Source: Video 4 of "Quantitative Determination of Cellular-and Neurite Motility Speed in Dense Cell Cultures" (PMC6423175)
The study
The authors develop software that separates cell structures in time-lapse images and measures how fast they move in dense cultures, where single cells are hard to track. They test it on several cell types and on simulated cells.

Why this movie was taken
It shows cell bodies and neurites digitally separated in a mixed neuron and glia culture from newborn Wistar rat hippocampus, about two days in culture at the start. No drug is mentioned for this movie. The source is label-free phase contrast (10x objective), one image every 15 min. The colours are not fluorescence: red is what the software classed as somata, green is what it classed as neurites. Successive images were averaged before the video was made. Single panel. The printed clock starts at 00:00:00 and ends at 21:15:00; with 182 frames at 15 min it appears to wrap after 24 h, so the total is about 45 h. Printed scale bar 25 µm (drawn twice in the first frame).

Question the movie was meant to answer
How do the somata and the neurites each move and change over time?

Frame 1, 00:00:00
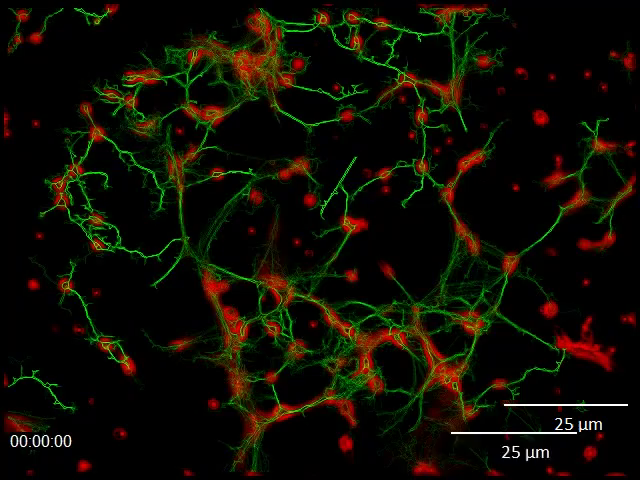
Newborn hippocampal neurons are rebuilding a network after dissociation. Each soma, which houses the nucleus and most protein synthesis, sends out neurites tipped by growth cones, where actin dynamics and adhesion drive exploration and microtubules consolidate the advance. In such cultures, axons usually specify within the first days, dendrites mature later, and glia divide and spread, providing adhesive and trophic support. The movie asks how somata and neurites move separately: neurites by extending, retracting and bundling, somata by migrating or being pulled along tense processes.

At about two days in culture, the network is already connected but patchy. Somata sit in chains and clumps joined by long neurites, some probably fasciculated, with a dense mesh in the lower centre and large open spaces between. Branched free ends suggest neurites still exploring. Because each image averages about 2.5 h of recording from its clock time onward, crisp processes held still that long, while feathery sheaves are processes swinging during those hours or flat, motile cells; the unaveraged companion recording of this field contains both. Shape alone cannot separate axons from dendrites. Many small round bodies lack neurites and may be debris, dying cells or unattached cells classed as somata. Somata would measure only about 3 µm by the printed bar, implausibly small for these neurons, so I would not take absolute distances from it.

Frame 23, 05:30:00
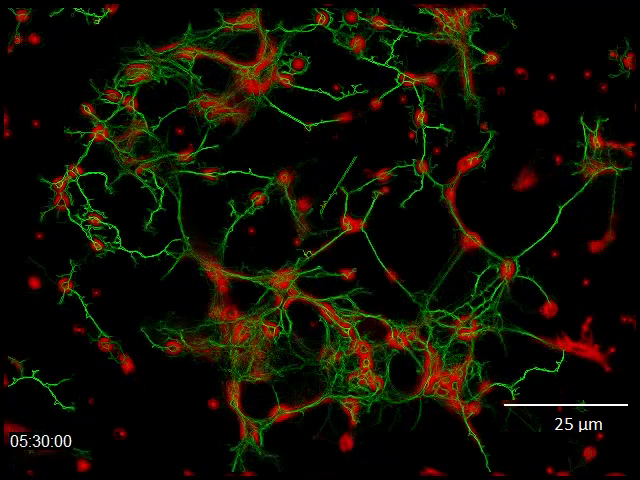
The network is remodelling by moving somata and re-anchoring links, more than by general outgrowth: the area classed as neurite rises only about 14%. The central neuron's splayed strands toward the neighbouring hub resolve into one straight process by about 04:00. The unaveraged companion recording shows one branched process whose fork slides about two soma diameters toward the hub while its side branch to the mesh fades, so the splay is mainly that neurite swinging, probably as adhesion and tension shift the fork. The neuron's link through a smaller soma to the lower mesh becomes crisp over about 01:45-02:45; it already existed at the start, so it has steadied rather than newly formed. The strands right of the mesh also thin, and the hub's feathery upward projection is gone by 01:45.

On the right, a soma shifts about two cell diameters into the cluster above it, yet the long neurite behind it stays attached and lengthens, which suggests towed growth or somal translocation. A nearby cell loses its short process to that cluster by about 03:00 and moves away, so it is probably migrating. In the lower left, the compact soma chain loosens into diffuse mesh, from moving neurites or spreading glia.

The outer left arcade barely changes, and many small round bodies stay fixed, which favours debris or dead cells for those.

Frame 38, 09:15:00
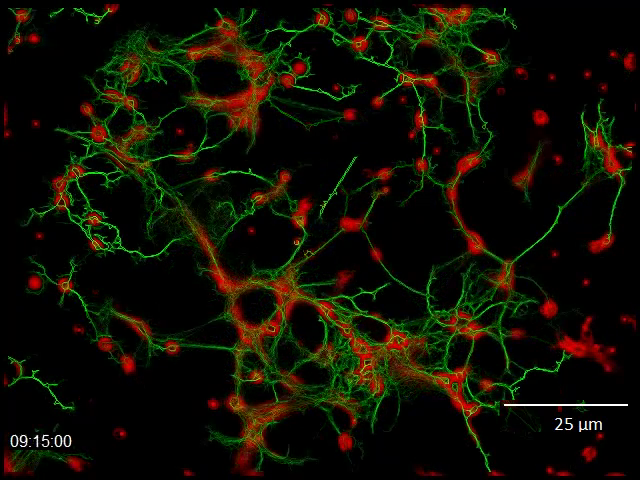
The lower network is condensing into cords around open spaces, probably because neurites zip together by adhesion while tension draws somata into line. The diffuse mesh at its left side, which had loosened earlier, clears by about 07:30, leaving rounded gaps edged by somata and bundled neurites, so that loosening was reversible. Part of the clearing is a cell leaving: a faint feathery patch moves out of the mesh's left edge and later lies beside the link to the upper-left cluster. The unaveraged companion recording resolves one flat, granular, ruffling cell, probably glial or microglial, crawling there at about three soma diameters an hour between 07:30 and 10:00. The thin link itself becomes a thick, straight cable containing soma signal, either from cell bodies moving along it or from an elongated glial cell. A soma farther left also gains a straight process into the mesh.

Other links weaken. The strand from the right-hand chain to the mesh disappears, and by 09:15 the link to the branched cell at far right is lost. The small soma on the central neuron's process moves toward that neuron while the process bows, which suggests soma translocation along a slackening neurite rather than towing under tension.

The left arcade remains largely stable.

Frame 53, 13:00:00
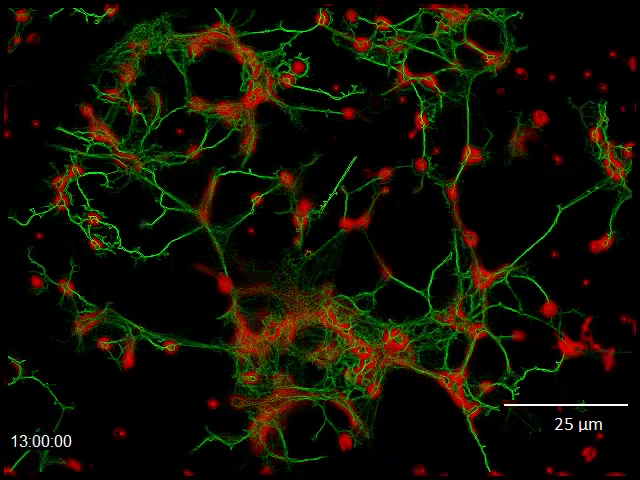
The lower network is condensing and loosening at the same time. On its left, the cords around two rounded gaps broaden from about 10:30 and the gaps largely fill with diffuse soma and neurite signal, probably because cells and broad processes sweep across them during the averaged hours. From about 11:45 a faint fan spreads toward the central neuron, and the straight process there loses definition. The unaveraged companion recording shows a flat, ruffling cell crawling from beside the upper-left cable into this part of the network between about 12:00 and 13:45, so the fan is at least partly that cell, probably glial or microglial, together with the swinging neurite. On the mesh's right, strands to the neighbouring soma chain condense into one taut cord.

The thick cable at upper left thins as an elongated soma appears farther up, by a three-way junction, which favours a cell moving along it. The right-hand chain straightens as its lower junction shifts inward, while its long neurite to the far-right cluster stays attached, suggesting tension and neurite lengthening. The small soma on the central neuron's process now moves away from that neuron, so its translocation is reversible.

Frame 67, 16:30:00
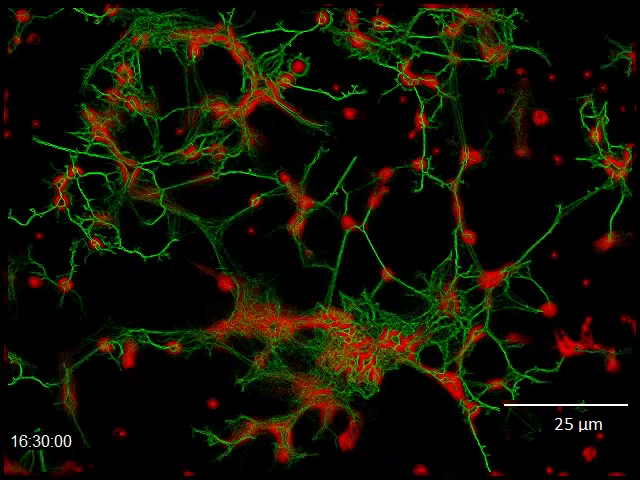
The lower network is contracting into fewer, thicker aggregates, probably because neurite adhesion and actomyosin tension together outpull attachment to the dish. By 14:15 the left cord around the gaps has collapsed, and the somata gather into a horizontal band and a compact clump. The lower arc stays joined mainly at its centre. The fan below the central neuron narrows over 13:30-14:45 into one straight process that then persists. In the unaveraged companion recording the flat, ruffling cell has by then entered the mesh, and the neuron's process, which had run to the hub, is anchored farther along the contracting band. The process was therefore swung to a new anchor, by the contraction, the passing cell or both.

Outgrowth continues locally: the small soma group between the central neuron and the upper-left cluster extends a thin neurite that appears to meet this process by about 16:00. The central neuron's adjoining soma moves up and away along its own process, and at lower left an elongated cell moves outward with its link still attached.

The upper-left arcade, until now largely stable, also rearranges: its ring loosens, while the elongated soma swings from the three-way junction onto the upper neurite. The right-hand vertical link splays and fades.

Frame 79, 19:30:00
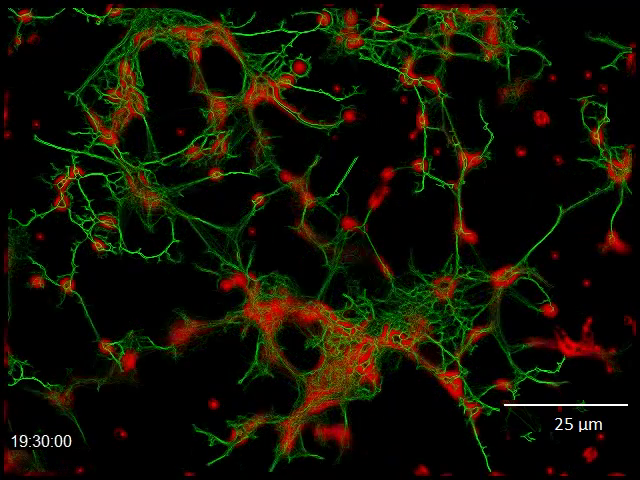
The lower network is again condensing around an open space, which makes its gaps recurrent features. Diffuse mesh between the horizontal band and the clump clears by about 18:00, leaving a rounded gap edged by curved cords, and the lower arc then merges with the clump. Adhesion and tension probably draw neurites and somata to the rim. Contraction is not uniform: soma signal moves outward from the band along the left cord, probably as cells migrating on bundled neurites.

The neurite from the soma group between the central neuron and the upper-left cluster zippers with the central neuron's lower process, pulling it into a kinked Y as soma signal advances along the neurite; the upper limb fades by 19:30. In olfactory axons such zippering is driven by shaft adhesion and opposed by tension (PMC5478281). Nearby, the smaller soma loses its link to the mesh by about 18:00 and later elongates along its remaining process.

New links also form. Soma signal descends from the upper-left cluster toward that soma group, establishing a strand, while a right-chain soma extends a fresh neurite upward. The arcade's somata gather into a chain.

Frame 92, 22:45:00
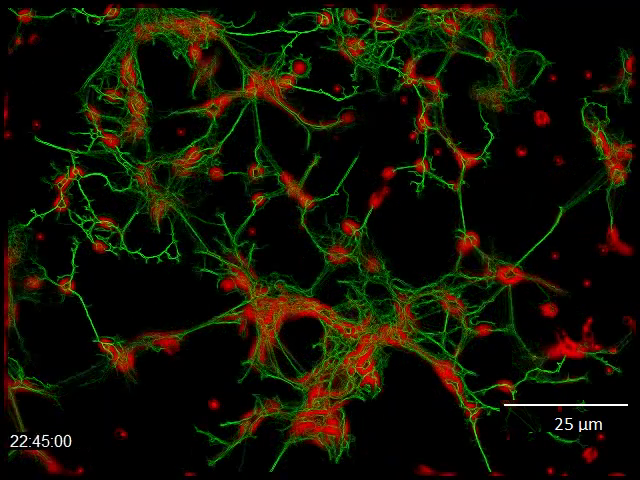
Somata are moving to neurite junctions while diffuse mesh is drawn out into separate cords. The soma signal that had advanced along the new neurite reaches the Y below the central neuron, leaving that neurite thin. Signal stretched along the neuron's right-hand process also shifts inward, and by 21:45 two compact cell bodies lie at the junction. This fits somal translocation, probably with actomyosin pulling the nucleus along a leading process, though glia cannot be excluded.

The mesh to their right opens into a polygonal network of cords with somata at its nodes, as expected if neurites zipper by adhesion until tension in the cords balances it. The left gap stays open while its bordering cord splays into straight strands. The clump shifts soma signal to its lower end, and the outward-moving cell on the left cord nears the pair beyond, supporting migration.

Links turn over elsewhere. The upper-left cluster's descending strand sharpens, ending at a rounded soma, and the right chain joins the mesh-edge soma diagonally, while that soma's curved neurite to a round neighbour dims without being lost, since the unaveraged companion recording still shows it thinly. The same soma extends a broad straight process outward past that neighbour. The arcade's right ring breaks open.

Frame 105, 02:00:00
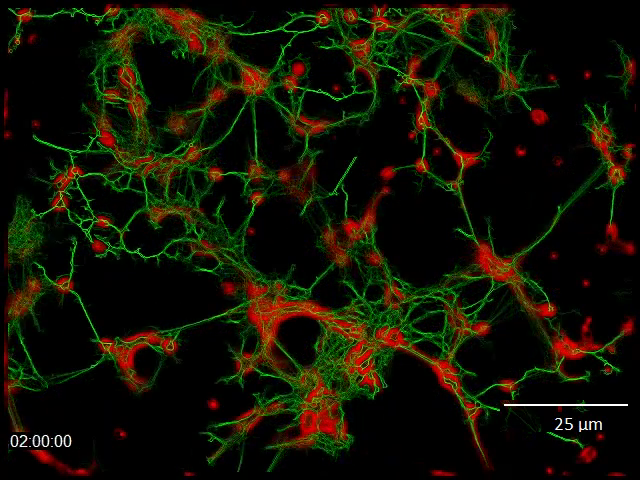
Cell bodies are travelling along existing neurites and converging into shared clusters, which shortens some links and stretches others. The lowest soma of the right-hand chain slides down into the mesh-edge soma by about 00:30, while the neurite behind it stays attached and lengthens, as expected if actomyosin draws the nucleus along an anchored process. From the merged cluster, an existing neurite that ran downward swings across, seen as a fan at about 00:45, and by about 01:30 becomes a soma-containing cable to the lower-right cell group. It passes beside a round cell that already had its own curved neurite to this cluster, so that cell was part of the network, not debris.

Near the Y, a soma stretches into its neighbour along their shared process. The elongated soma pair above becomes diffuse after 01:00; in the unaveraged companion recording a cell body leaves it and slides down its process toward the Y by about 02:30, so this is motion rather than flattening.

The upper-left cluster's right arm pulls its soma inward, then links by a curved neurite to the upper mesh. At far lower left, a soma chain bows around a new gap, and the main left gap rounds up, consistent with tension along bundled neurites.

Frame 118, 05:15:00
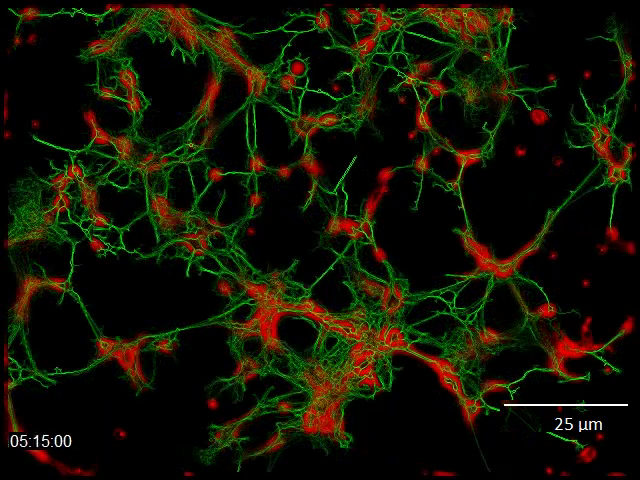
Cell bodies keep redistributing along the neurites that join them, so clusters formed earlier now break up again. The merged cluster at the right mesh edge spreads its somata up both anchored neurites, toward the right-hand chain and the far-right cluster, becoming a V by 04:45. Its cable to the lower-right cell group empties of soma signal and thins to a bare neurite, so the soma traffic there was brief while the link remains. Tension along the two upper links probably guides the cells, but active migration would look similar.

Below the Y, a diffuse cell body leaves its neighbours and soma signal reappears lower, joining the mesh by about 04:15. The unaveraged companion recording follows this as one cell covering about three soma diameters in two hours, confirming migration, and crisp neurites remain in its wake. The pair above, diffuse earlier, is compact again by 03:30.

The main left gap shrinks as neurites fill its lower side and its left cord shortens. The far-lower-left loop collapses, while the arcade clears around an elongating soma on its right side. These gaps therefore probably depend on shifting balances of tension and adhesion.

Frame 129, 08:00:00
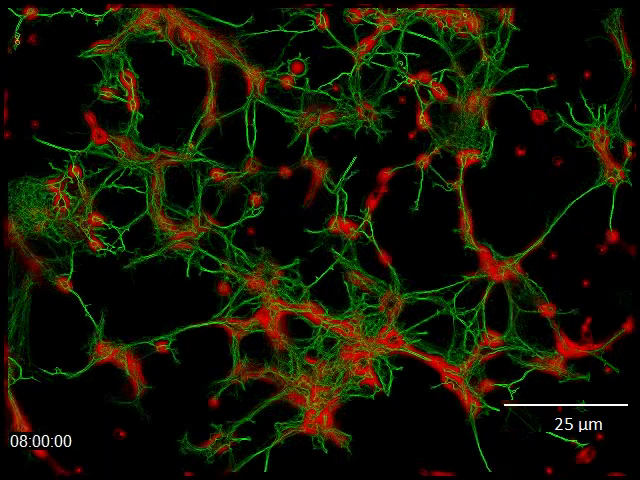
Cell bodies are again redistributing along anchored neurites, so the V at the right mesh edge was a passing arrangement. Soma signal leaves its limb toward the far-right cluster, mostly by about 07:00, while remaining at the junction and stretched along the other limb. The emptied neurite stays attached and straight, consistent with tension and with somata moving along it rather than the whole link retracting.

Above this, diffuse neurite signal spreads down from the upper cluster from about 06:30 and fills the space inside the right-hand chain's loop. The unaveraged companion recording shows a flat, motile cell spreading and then elongating into this space, so the signal is at least partly a non-neuronal cell, probably glial, rather than a splaying neurite sheaf alone.

In the lower network, the clump sends soma signal up its left side as its outgoing strands gather into straighter cords, and the main gap narrows further. The soma at the end of the lower-right cord has a faint process that becomes crisp by about 06:15, suggesting it is stabilising. At far left, the arching soma cord dissolves as the feathery mesh above it expands. That mesh is mainly one large, granular, ruffling flat cell in the companion recording, probably glial or microglial.

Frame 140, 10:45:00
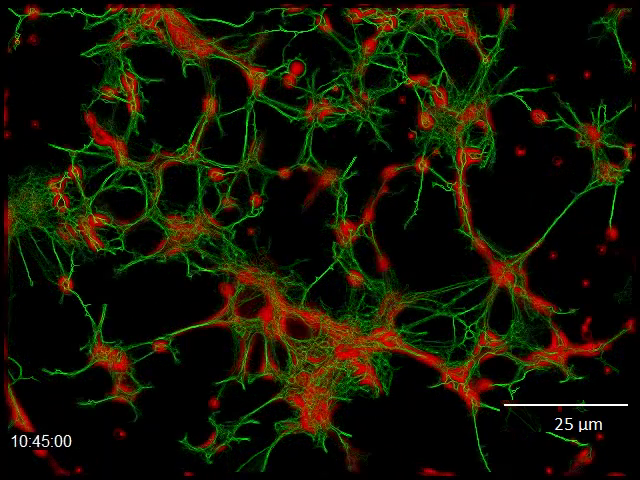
The lower network is again separating from diffuse mesh into cords around open spaces, probably by neurite adhesion with tension straightening the cords. At its upper-left end, the mesh below the left cord separates into near-vertical cords by about 09:00-09:45; some look like broad processes of stellate, possibly glial, cells in the unaveraged companion recording. A gap opens above that cord over the same period, and soma signal builds up along its rim. In the arcade above, soma signal leaves the left limb for the lower junction, mainly by about 09:30, while neurites persist behind it. This supports cell bodies travelling along standing neurites.

Soma signal also connects the right mesh-edge junction to the lower-right cell group again by about 09:30, then appears to separate by 10:45. This time it follows the curved neurite through the round cell, not the straight cable used earlier, so cells take alternative standing routes between the same nodes. At far right, the elongated soma signal divides between two radiating nodes, probably neighbouring cells moving apart.

At far left, the feathery mesh contracts, leaving straight strands fanning downward, at least one reaching the round soma below. Retraction fibres of a flat cell would look like this, but so would neurites under tension. In the right-hand chain's loop, the earlier diffuse spread partly clears as somata compact.

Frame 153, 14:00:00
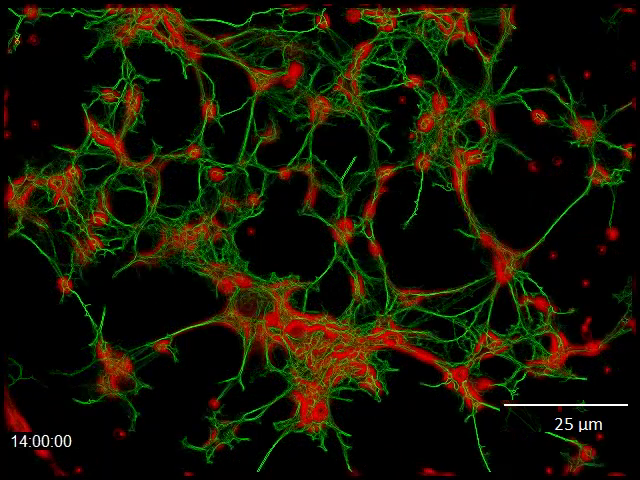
The central network is again being drawn from diffuse mesh into cords, probably by neurite adhesion, with tension straightening them. Below the Y, the mesh clears by about 12:30, leaving open spaces bordered by crisp neurites. One neurite joins the lowest soma on the right limb to a cord toward the right mesh-edge junction; that soma then shifts slightly back up, while soma signal sharpens along the cord. Near the Y's top, a blurred soma swings downward and becomes compact as neurites link it to the upper limb, and a long new strand descends from the upper cluster.

The opposite happens at the main left gap, which fills with diffuse signal by about 13:30 as the cords beneath lose soma signal and collapse together, perhaps through cells spreading or migrating upward.

At far left, the feathery mesh gives way to soma clumps and most fanned strands fade, though one to the round soma stays, so they are probably not all retraction fibres. Beside the upper-left cluster, soma signal joins a round body to the cluster's arm by 14:00. In the unaveraged companion recording the round body stays still and round while a small neighbouring cell and a cluster process come up to it, so this is contact by neighbours, not the body coming alive.

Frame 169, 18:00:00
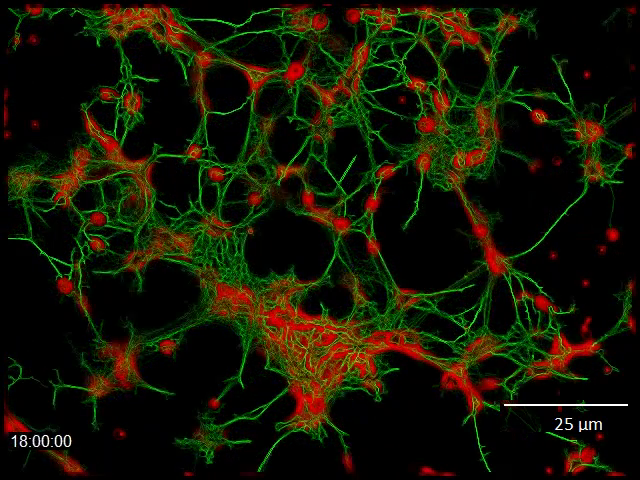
Cell bodies are still travelling along standing neurites. At lower left, a soma leaves the far-left mesh, passes the stationary round soma by about 17:15 and continues down toward the lower-left cluster, so neighbouring cells on one path can behave independently. Soma signal on the Y's left limb likewise slides down toward the junction by about 16:00, probably by somal translocation.

Links meanwhile change at different speeds. The cord from the lower-left cluster to the clump stays straight until about 17:15, then splays into faint strands by 18:00, leaving its small soma outside the main bundle as the cluster spreads apart. The unaveraged companion recording shows it still continuous, so the splay reflects a link shifting sideways or loosening, not parting. The strand to the right mesh-edge junction ends freely by 18:00, while the bowed cable above that junction straightens.

At far left, soma clumps give way to feathery mesh again from about 16:00. In the companion recording one large flat, ruffling cell occupies this place, so repeated spreading and retraction of a probably glial or microglial cell explains the recurrence, with neurites contributing less.

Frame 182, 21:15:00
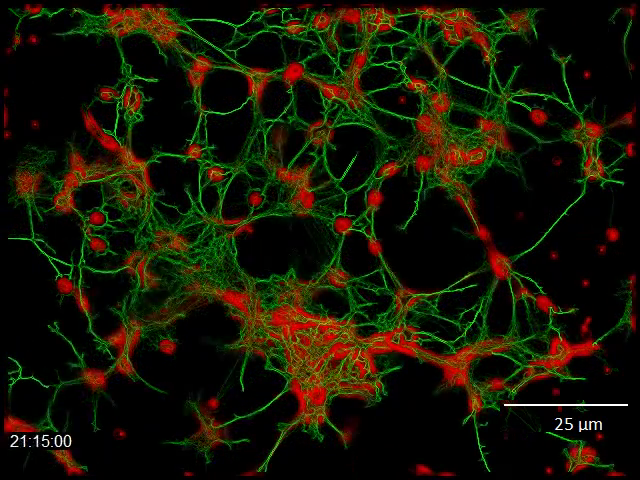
Cell bodies are reusing the network's links to the end, with no sign of settling. From about 19:30 soma signal enters the cord between the lower-left cluster and the clump from the clump end, and by 21:15 it has broadened and arched into the gap above. The unaveraged companion recording shows an elongated, probably glial cell moving out along this cord, with uneven tension perhaps drawing it sideways.

An isolated stellate cell beyond the clump loses its crisp outline to blur by 21:15. In the companion recording it rounds up and becomes two cells between about 21:45 and 22:30, a division, so it is not a neuron and glia or precursors are still proliferating.

Above the main gap, soma signal stretched between two cells withdraws toward both ends by about 20:15, leaving a faint neurite fan that later spreads along the gap's right rim. At lower left, the passing soma's process reaches the cluster, whose lower soma rounds up. The soma below the clump shifts toward it by 20:15. At far left, the feathery mesh again gathers soma signal as its flat cell rounds up.

Overall, somata relocate over hours, while many connecting neurites persist and others re-bundle. The area classed as neurite is now about 85% larger than at the start, and that classed as soma about 57% larger.

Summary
The culture is a mechanically coupled network in which somata move along neurites while neurites adhere, swing, bundle and reconnect, and flat, probably glial or microglial cells crawl through it. Neurite-to-neurite adhesion probably drives zippering; in olfactory axons tension opposes it (PMC5478281), so here tension more likely straightens links and pulls on somata. No force or molecule was measured.

At the start the network was connected but patchy. Over the first 13 h some links straightened while others were lost, and the lower network formed cords around gaps that partly refilled. By 16:30 it had contracted into thicker aggregates, and its gaps reopened by about 18:00. Somata reached the Y junction below the central neuron by 21:45.

On the second day (clock 02:00 is about 26 h), somata merged at the right mesh edge, then spread along anchored neurites by 04:45 and mostly left one limb by 07:00. Somata used a straight cable toward the lower-right cell group, then by 09:30 a curved neurite through a round cell. By 21:15 (about 45 h) neurites joined the upper and left clusters more extensively: the area classed as neurite had grown about 85% and that classed as soma about 57%, yet links were still changing.

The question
The movie answers this partly. Somata shift intermittently over hours, often along existing neurites, gathering and dispersing reversibly. Neurites either persist, like the long link to the far-right cluster seen at 00:00, 13:00, 02:00, 10:45 and 21:15, or swing to new anchors, re-bundle, splay and disappear. The right mesh edge shows the contrast best: somata merge and redistribute between 00:30 and 07:00 on day two while the supporting neurites stay attached. The difference is modest over the whole field: outside the places occupied nearly throughout, the neurite pattern resembles itself after 12 h only slightly more than the soma pattern does (correlation about 0.36 against 0.30).

No speeds are shown and the scale bar looks unreliable. Each image averages about 2.5 h, so a moving neurite looks like a fan and event times are smeared. The classes are also impure: flat motile cells are partly classed as neurites, and an unchanging straight rod near the central neuron is probably debris.

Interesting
1. Gaps in the lower network open and fill repeatedly (07:30, 10:30, 18:00, then day two). This could reflect shifting tension and adhesion, or flat cells passing through. I am confident of the recurrence, not the cause. In olfactory axons blebbistatin halted coarsening while zippers stayed mobile (PMC5478281). Traction force microscopy, blebbistatin and glial labelling would test it here.

2. The long neurite to the far-right cluster stays attached for about 45 h while somata rearrange at its ends, and it lengthened early on. It could be a track or a tension-bearing link that grows when towed. I am fairly sure of the persistence, unsure of the mechanism. Laser cutting would reveal recoil; labelled microtubules would show whether material is added or stretched.

3. Part of the diffuse signal is not neurite. The unaveraged companion recording of this field shows a flat, ruffling cell crawling about three soma diameters an hour on day one, and a stellate cell dividing between about 21:45 and 22:30 on day two. They may be astrocytes, glial precursors or microglia. I am confident of the crawling and the division, unsure of the cell types. EdU, then staining the tracked cells for GFAP, NG2, Iba1 and βIII-tubulin, would identify them.

